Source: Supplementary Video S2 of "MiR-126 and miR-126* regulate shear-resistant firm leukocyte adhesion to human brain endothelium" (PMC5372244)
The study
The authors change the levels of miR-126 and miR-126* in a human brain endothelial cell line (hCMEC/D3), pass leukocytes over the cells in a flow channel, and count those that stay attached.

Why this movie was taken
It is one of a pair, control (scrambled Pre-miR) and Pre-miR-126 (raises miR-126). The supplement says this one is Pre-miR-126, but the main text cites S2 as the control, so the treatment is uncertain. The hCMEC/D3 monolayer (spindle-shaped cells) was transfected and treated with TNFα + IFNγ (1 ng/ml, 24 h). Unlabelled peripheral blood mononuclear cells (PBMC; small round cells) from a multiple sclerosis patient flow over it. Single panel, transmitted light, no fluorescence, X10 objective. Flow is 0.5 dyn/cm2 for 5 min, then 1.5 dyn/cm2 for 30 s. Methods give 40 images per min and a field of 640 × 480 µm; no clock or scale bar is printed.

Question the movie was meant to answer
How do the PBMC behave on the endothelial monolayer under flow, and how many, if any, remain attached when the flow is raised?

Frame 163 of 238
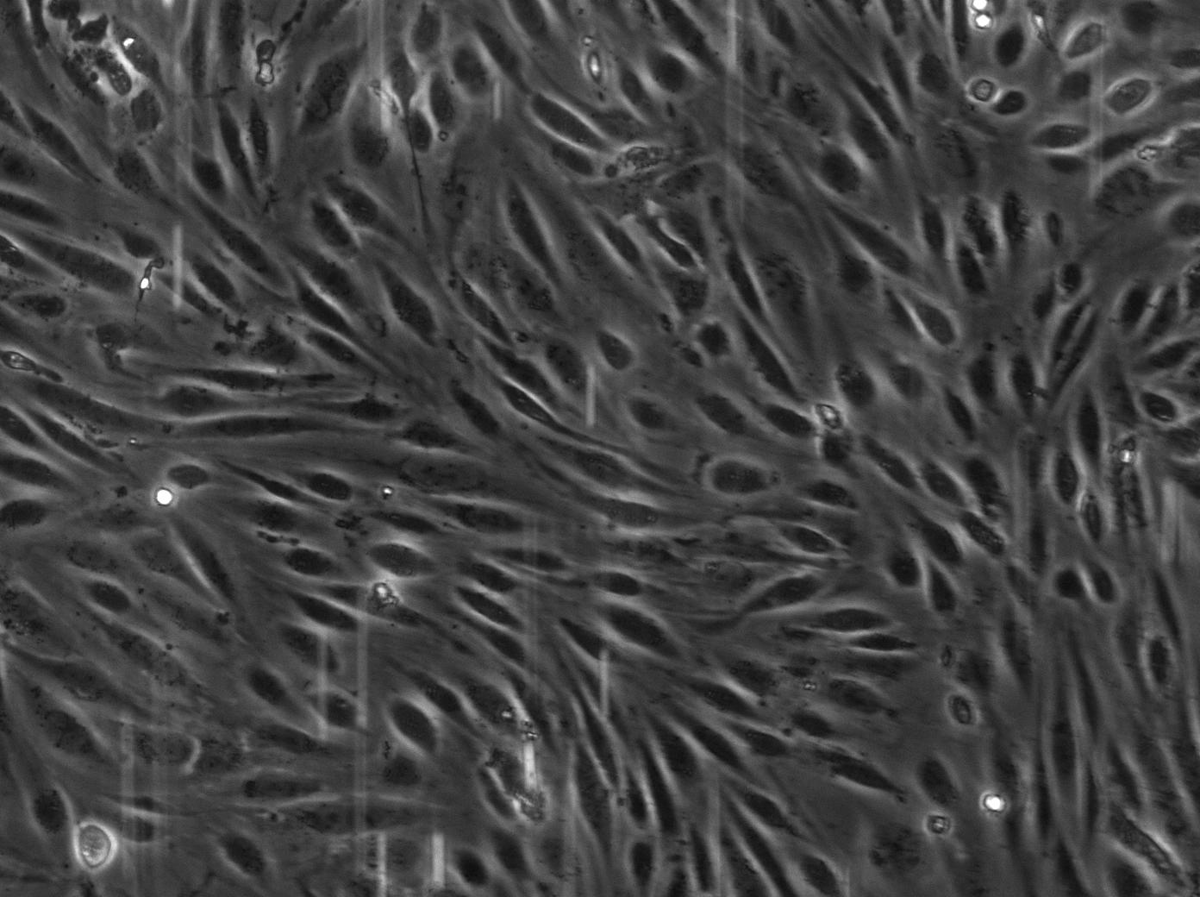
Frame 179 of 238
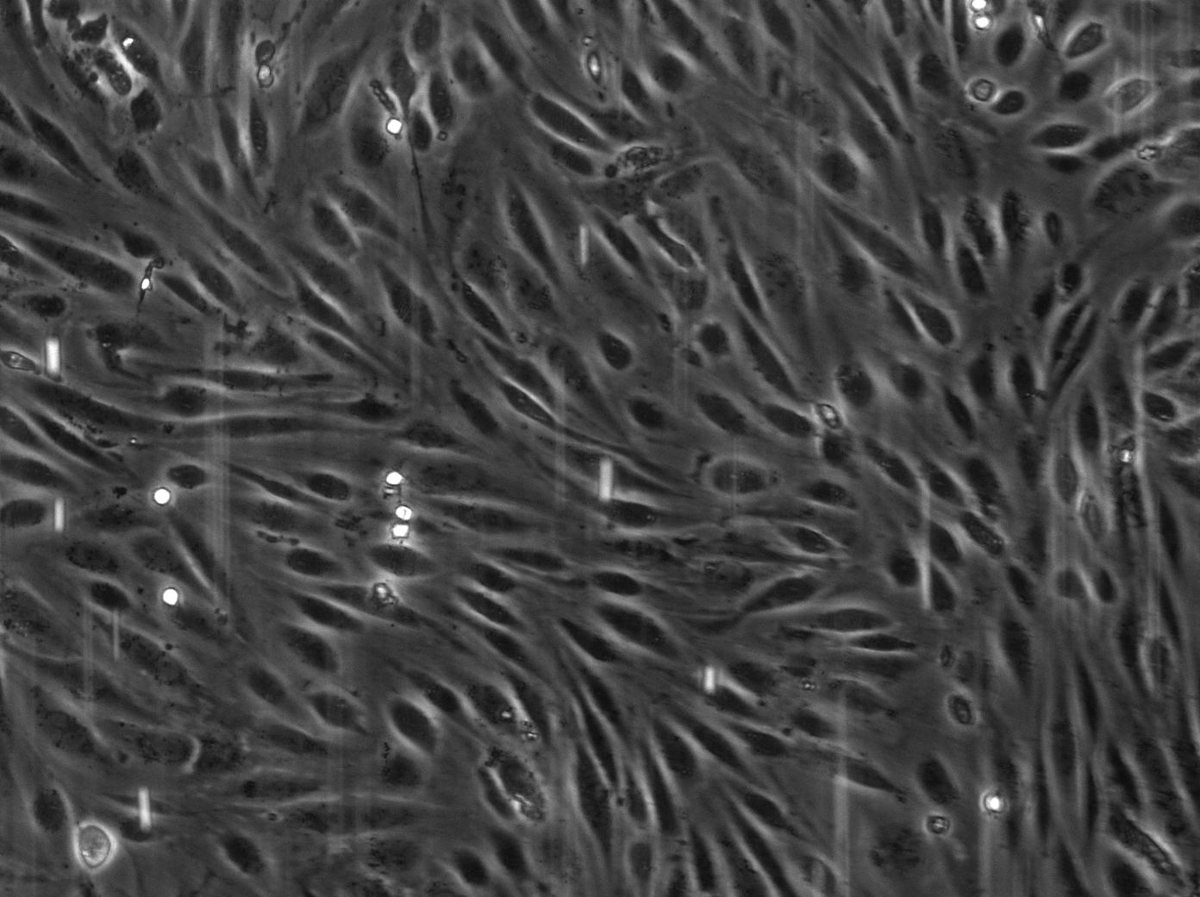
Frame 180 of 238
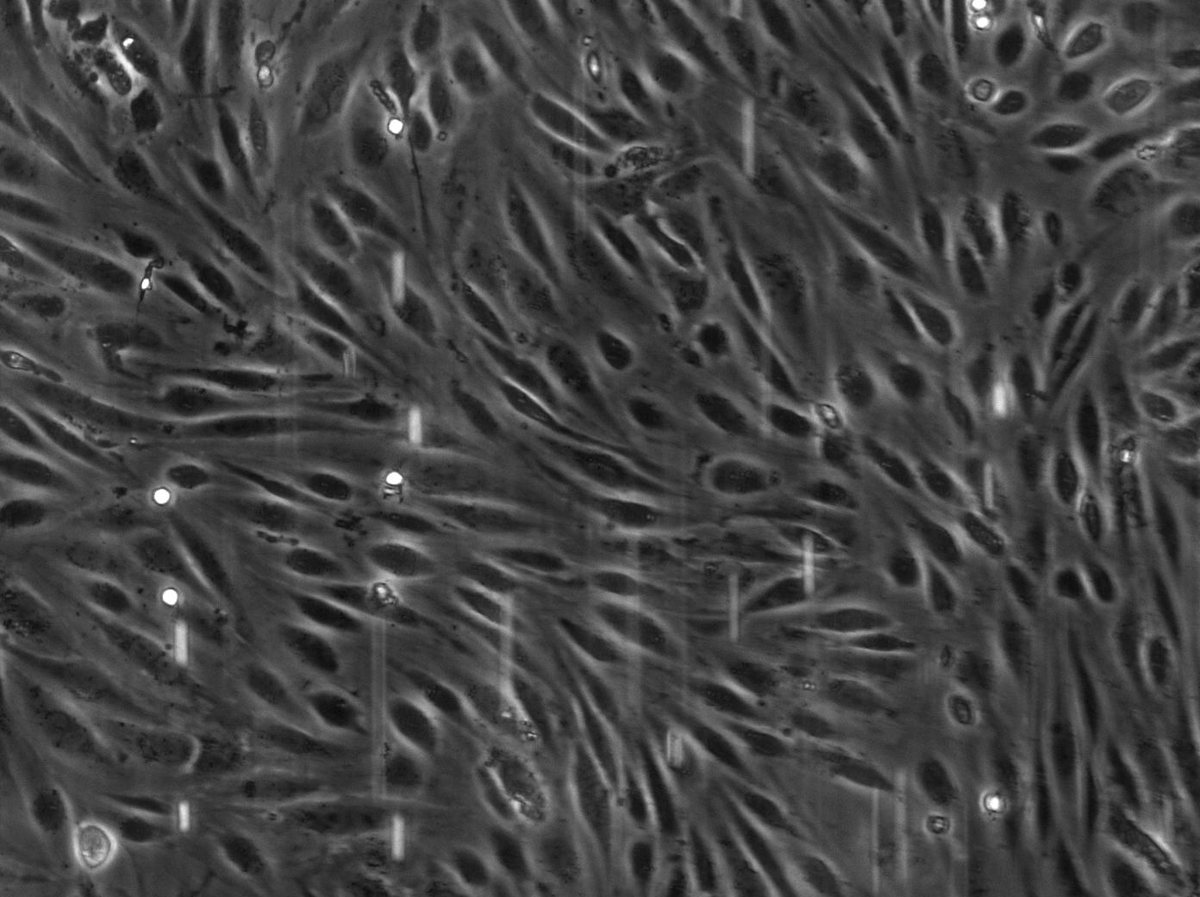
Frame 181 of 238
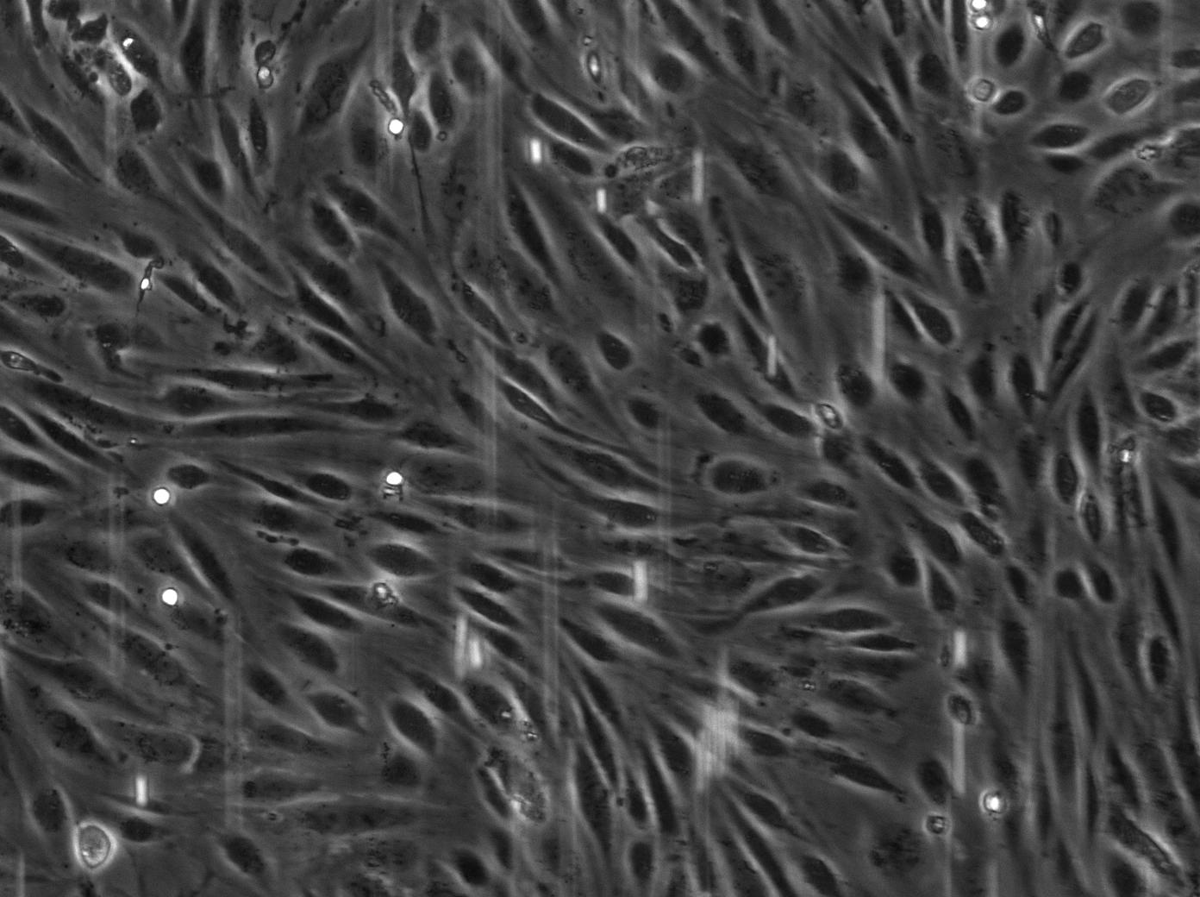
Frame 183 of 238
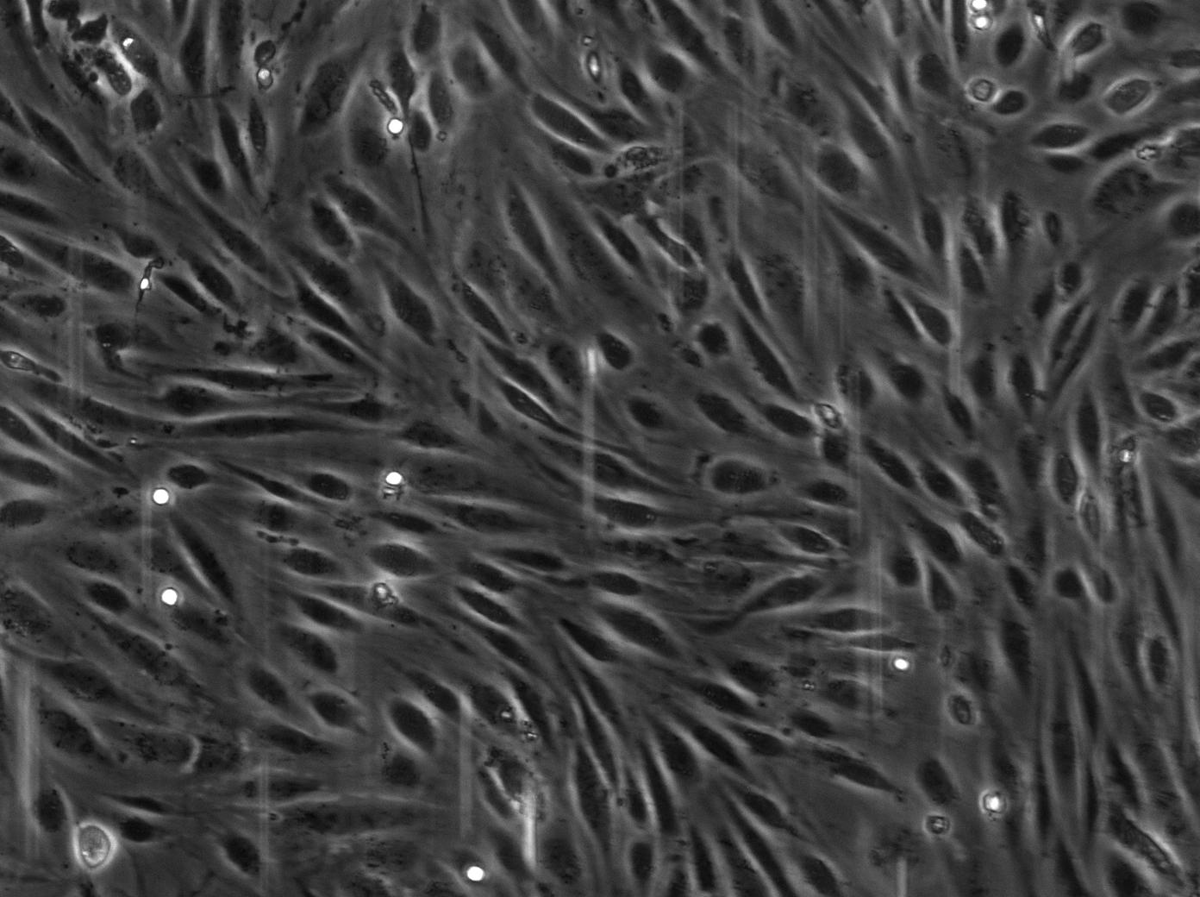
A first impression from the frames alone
Some arrested PBMC lose phase brightness in place while neighbours stay bright. Seen: the cell beside the thin process is bright at frames 170-204 and only a dim ring at the same spot by about 217-220. The lower-right cell, one of the earliest captures, shrinks to a small dim core by 238. The left-hand pair and the cell beside the baseline body stay bright in the same images, so whole-field focus is not enough to explain it. Established: on other brain endothelium, leukocytes above the sheet are phase-bright and those below are phase-dark. Inference: the dimming may be early crossing, flattening, or death of a subset of PBMC. The lower-right outline does not widen, which argues against simple spreading. Only some held cells change, so the arrested population may be mixed (for example monocytes and lymphocytes). A count of bright cells would miss these.

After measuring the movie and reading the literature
Some captured blood cells lose their bright look
About half a minute to a minute after sticking to a brain-vessel cell layer, 4 of 12 followed white blood cells lost their bright look while neighbours stayed bright; the companion film shows the same, and it resembles the known change when such cells change shape on, or begin to enter, the layer, although the films cannot tell which.

Not tested: depth, viability, cell type. One test ran against the easy explanation and is given below.

Four of 12 followed cells, including all four named, lose bright-core area (153 to 56, 143 to 30, 130 to 44 and 107 to 0 px), and eight change little. Two cells about 50 px apart behave oppositely in the same frames and image sharpness is steady, so this is a property of single leukocytes, not of focus or lighting.

It is not specific to this movie. In the dense companion S1, 4 of 27 isolated tracks dim (6 of 51 with clustered tracks), and a further S1 cell dims in about 20 s beside a bright neighbour. Numbers do not allow a treatment comparison. In the eight dimmed cells measured, dimming begins 19-37 frames after arrest, about 28-56 s, and five of eight onsets precede the nominal flow rise at frame 200, although all fall between frames 160 and 217, so a contribution of flow is not excluded.

Spreading was my first explanation, because the halo of one cell moves outward. Measured over all usable cells it fails: outer-rim change is -0.22 px in 8 dimmed cells and +0.06 px in 29 bright ones, p=0.97, and none of the dimmed cells widens by 1 px. The first reader was right that the outline does not widen. What does differ is position: dimmed cells shift 5.6 px against 1.5 px (p=0.003), though a shrinking core may move the fitted centre. Some elongate. This fits live cells changing thickness or pushing into the sheet better than death, but a leaking cell would also dim without widening, and no viability dye was used.

Evidence for the stage is split. Three of four named cells keep a bright core to the end and one regains brightness, as reported for flattened cells still on top (PMC9254146). Compact outlines, and two nearly uniform dark shapes (one here, one in S1), fit entry or crossing. I put live shape change or early entry together at about 80%, and do not separate them.

The source paper counts stationary cells described as small, round and white; the text passages, supplement and Figs 1, 3 and S1 do not report dimming. The literature does: protocols score phase-bright adhered, partly dark shape-changed and phase-dark crossed leukocytes, and brain endothelium shows the same switch. What is left is small: these two movies contain it unreported. A bright-only count would miss about 4 of 12 held cells here, but the authors counted by hand and may have included them.

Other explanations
1. Partial or complete crossing: about 35% for the main share of dimmed cells. FOR: outlines stay compact, as PMC9254146 reports for crossed cells; right-pair upper and S1 (158,203) end nearly uniformly dark. AGAINST: 3 of 4 keep a bright core, 1 of 4 re-brightens, recording ends within 1-2.5 min of arrest.
2. Death or membrane leak: about 10%. FOR: loss of refractive contrast without widening fits a leaking cell, and PBMC subpopulation samples were thawed. AGAINST: elongation and displacement in some, partial re-brightening in one. No viability dye; not excluded for non-moving cells.
3. Shear step as sole cause: about 7%. FOR: all measured onsets lie in f160-217. AGAINST: 5 of 8 measured onsets (f160, 161, 169, 177, 177) precede nominal f200, and neighbours do not respond. I could not find the step from streak length, so a contribution remains open.
4. Focus, lighting or splice: about 1-3%; bright neighbours in the same frames.
5. Subset difference (monocyte, CD8 T, NK): cannot tell, no labels in the film.

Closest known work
Nearest: PMC9254146 (opened): human CTL under flow on inflamed HUVEC, 10-20X phase contrast; bright-to-dark on crossing, and a separate flattened 'false positive' that darkens inhomogeneously and may brighten. Same optical change; different endothelium, purified cells.
PMC11577181 (opened): monocytes, 5 min perfusion on liver endothelium, 10X phase; bright = adhered, partly bright/dark = shape-changed, dark = transmigrated.
PMC11999694 (opened): T cells on mouse brain endothelium change from bright to dark on crossing; also human PBMC on human brain endothelium.
PMC13403075 (opened): monocytes on TNF-treated HUVEC; phase-dark on crossing, about 18% crossed by 5 min, completion usually 2-8 min after initiation.
PMC10204262 (opened): human Th cells/PBMC on TNF/IFN-treated human brain endothelium models; post-arrest probing, crawling, diapedesis scored.
PMC4888311 (opened): same laboratory-type assay, counts in passages found. PMC3560242 (opened): no phase-term match.
Left as new: only that it is seen, unreported, in these two hCMEC/D3 movies.

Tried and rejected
Lateral spreading as the shown cause: rejected as a general statement after testing 8 dimmed and 29 bright cells (p=0.97); an earlier reading from two cells did not generalise. Core maximum (saturates). Focus, lighting and repeated frames. Simple ageing: S1 fading by age class 1/20, 1/22, 1/19, 3/19; this movie 0/1, 0/1, 1/5, 1/2, no clear rise. Shear step from streak length: not found. Rim fits for topLow, mid, bottom and clustered cells are noisy (bottom -3.6 px without dimming). A body at about (264-278,70-80) changes contrast but lies at a site already bright before most arrivals; not counted.

